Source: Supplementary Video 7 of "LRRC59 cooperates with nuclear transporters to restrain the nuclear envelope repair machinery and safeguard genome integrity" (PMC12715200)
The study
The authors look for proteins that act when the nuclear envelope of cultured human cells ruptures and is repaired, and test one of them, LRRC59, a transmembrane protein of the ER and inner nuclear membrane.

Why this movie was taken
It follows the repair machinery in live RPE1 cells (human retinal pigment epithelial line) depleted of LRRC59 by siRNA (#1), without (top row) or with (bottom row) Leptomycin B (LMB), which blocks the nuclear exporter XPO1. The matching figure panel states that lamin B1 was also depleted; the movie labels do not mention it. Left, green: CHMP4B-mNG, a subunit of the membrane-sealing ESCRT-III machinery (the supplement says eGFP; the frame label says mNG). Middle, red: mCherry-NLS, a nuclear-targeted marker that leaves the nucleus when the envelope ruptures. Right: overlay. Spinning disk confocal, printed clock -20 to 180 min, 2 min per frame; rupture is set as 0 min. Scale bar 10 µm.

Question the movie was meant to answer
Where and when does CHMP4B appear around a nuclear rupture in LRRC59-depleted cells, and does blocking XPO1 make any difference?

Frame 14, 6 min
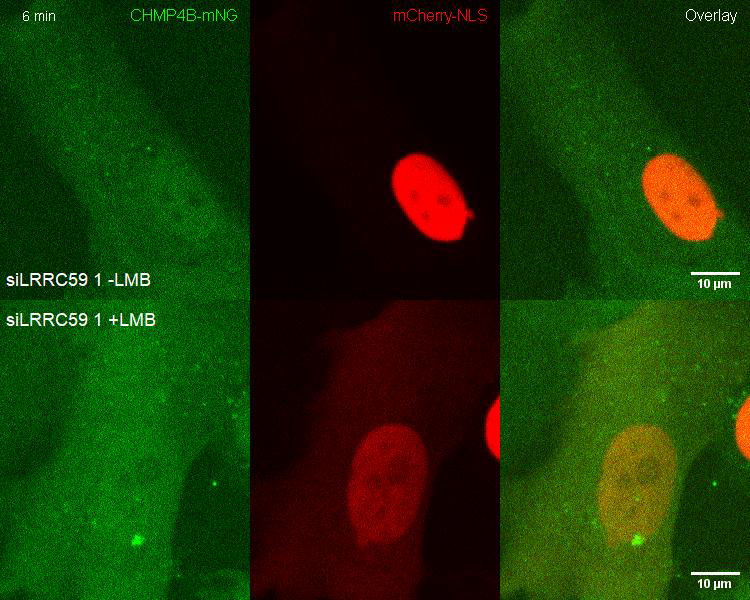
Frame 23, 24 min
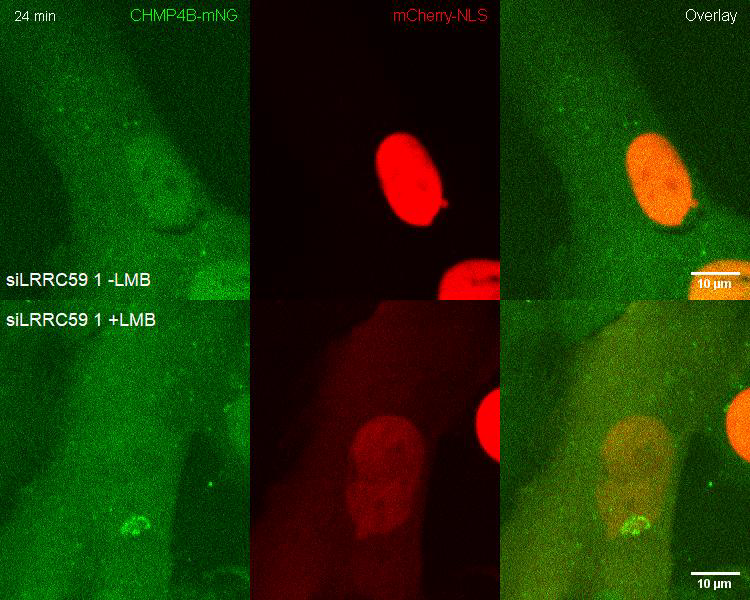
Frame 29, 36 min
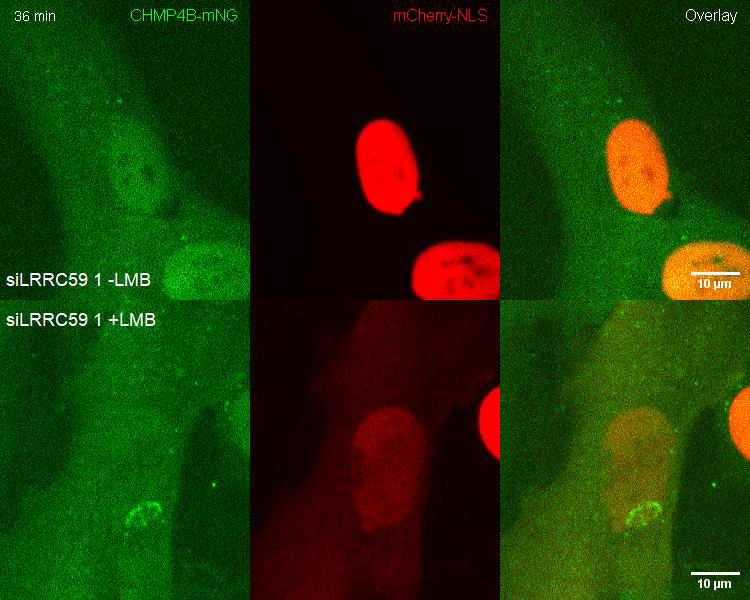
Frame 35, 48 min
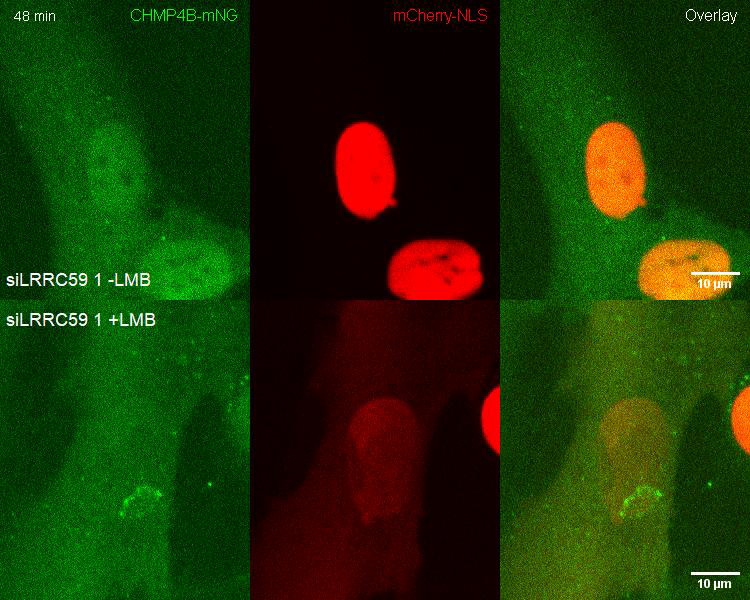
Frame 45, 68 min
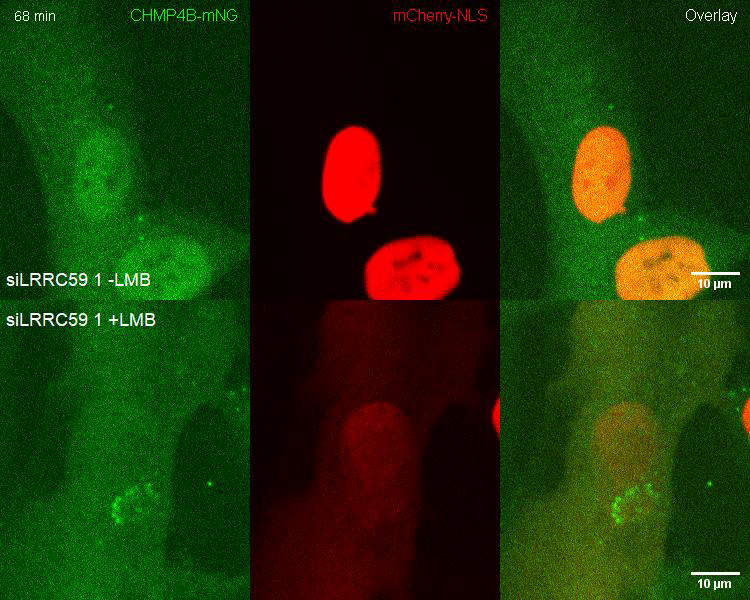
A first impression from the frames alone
CHMP4B forms a hollow loop that grows outward instead of constricting. Seen: the CHMP4B focus opens into a ring by 12-16 min, then spans about 6 µm at 24 min, 8 µm at 36 min, 10 µm at 48 min and 11 µm at 68 min. Its centre stays nearly empty, and total signal does not rise over 24-48 min. Established: ESCRT-III is expected to narrow a hole and then leave, as in the untreated cell. Inference: spreading from about 24 to 48 min looks roughly steady and then slows, as if CHMP4B tracks the moving front of a membrane or adaptor patch. The hollow form matters: if LEMD2 fills the patch, as in the companion video, CHMP4B may assemble only at its edge. A widening hole with CHMP4B on its rim is the main alternative.

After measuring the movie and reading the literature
Repair-protein ring widens around an unrepaired nuclear tear
In one filmed cell lacking LRRC59 and treated with an export blocker, the membrane-repair protein CHMP4B gathers at a tear in the nucleus and opens into a widening, broken ring instead of leaving within minutes, which the source paper already describes in substance as a CHMP4B wave, likely at the edge of spreading LEMD2.

What is missing comes first: no supplied movie shows CHMP4B and LEMD2 in one cell, a membrane marker, or a second Leptomycin B cell with CHMP4B. The ring is seen in 1 of 1 such cell; its cause is untested.

When a nucleus tears, ESCRT-III normally gathers and leaves within minutes. The untreated LRRC59-depleted cell in this movie does that: its CHMP4B focus is present at 0 and 2 min and gone by 4, as the paper's averages show (Fig. 5d). In the Leptomycin B cell the focus starts solid, hollows by 12-16 min, and becomes a loop 6.7 µm long at 24 min, 8.5 at 36, 10.2 at 48 and 11.2 at 68. Widening over 24-48 min holds at three thresholds, and total signal does not rise. The first reader's main numbers stand.

Several measurements go against the tidy version. The centre refills at 18-22 min and is near empty only from about 40 min. The slowing after 48 min is not secure at a strict threshold, and signal tends upward over 48-74 min. The rim is beaded, dim on one side, and scatters after 70-80 min.

In the companion movie LEMD2 forms filled, spreading patches in 2 of 2 Leptomycin B cells. A CHMP4B loop around such a patch fits assembly at its advancing edge, which I put at about 65%. Against it, the condition-matched LEMD2 patch was smaller than the CHMP4B loop at 24-68 min, and LEMD2 is saturated on display. Lingering ESCRT-III need not spread: the one CHMP2A-depleted nucleus kept a compact focus, and a ruptured micronucleus kept scattered small foci without a widening loop. A widening bare hole is not excluded. mCherry inside the loop equals the rest of the nucleus at 38-42 min and is slightly lower at 68, but it may be bound to chromatin.

The source paper already states this: 'a prominent wave of CHMP4B foci', 'likely occurring at the leading edge of the spreading LEMD2', citing this video, and again in the Discussion. Fig. 7b shows this cell with the hollow loop at 30 min. Fig. 7d counts CHMP4B spread in about half of treated and about 15% of untreated nuclei. The nearest other result opened is in yeast, where blocking Xpo1 gathers Chm7 at the nuclear rim.

What is left is one cell's numbers: the loop lengthens from 14 to 48 min while signal per perimeter falls by about a third. That hints at a limited or exchanging pool, but later frames weaken it. The finding is real and already in the source paper.

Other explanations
1. Widening bare hole with CHMP4B on its rim, about 20%. For: nucleus stays leaky for 180 min; lamin B1 depleted; mCherry slightly lower inside at 68 min (74 vs 86). Against: LEMD2 patches are filled in the sister movie (2 of 2 cells); mCherry inside equals the rest of the nucleus at 38-42 min. Not decisive: chromatin-bound mCherry could sit under a bare hole.
2. A fixed CHMP4B assembly passively stretched, about 5% as the whole cause. For: total signal does not rise over 24-48 min and signal per perimeter falls. Against: signal tends up over 48-74 min and per-perimeter signal shows no trend over 48-68 min; beads change and gaps open. FRAP would decide.
3. Optical-section or other effect (tilted cap cut by the focal plane), about 10%. For: lower side dim, one-frame red brightening at 22 min. Against: both sides visible over the nucleus and smooth growth at three thresholds.

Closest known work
Nearest: PMC12715200 (source, opened): same cell, same wave, same leading-edge reading. Left as new: only the numbers for one cell (loop length and rate, hollowness, signal that does not rise, falling signal per perimeter).
PMC6461442 (opened in passages): in budding yeast, blocking Xpo1 with LMB gathers Chm7 in foci at the nuclear rim, and hyperactive Chm7 foci mark fenestrated inner-membrane sheets. Same export control; no expanding CHMP4-type ring after rupture in the passages read.
PMC11445188 (opened in passages): BAF, LEMD2 and CHMP7 at laser ruptures in the first frames; no CHMP4B ring or LMB in the passages read.
Abstract openings only: PMC6465242 (ESCRT-III at ruptured micronuclei), PMC8324300 (CDK1 and CHMP7), PMC8657813 (BROX in repair). The source's reference 18 on unrestrained ESCRT-III did not surface in the searches and was not read.

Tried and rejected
First segmentation gave no output, rewritten. Claim that CHMP4B total is fixed after 14 min, kept in the first draft, is narrowed to 24-48 min (14-48 for signal per perimeter) after the threshold and aperture tests. LEMD2 rim/core comparison cannot test for a rim because of saturation; rows where that segmentation picked a neighbouring cell at the panel top were ignored. LEMD2-CHMP4B front-speed match tried and not supported in the siLRRC59+LMB cell. mCherry as a bare-hole test: no step at the loop edge, not decisive. Loop closure by sectors: band too broad. CHMP4B segmentation after about 74 min jumps between fragments and was not used for rates.

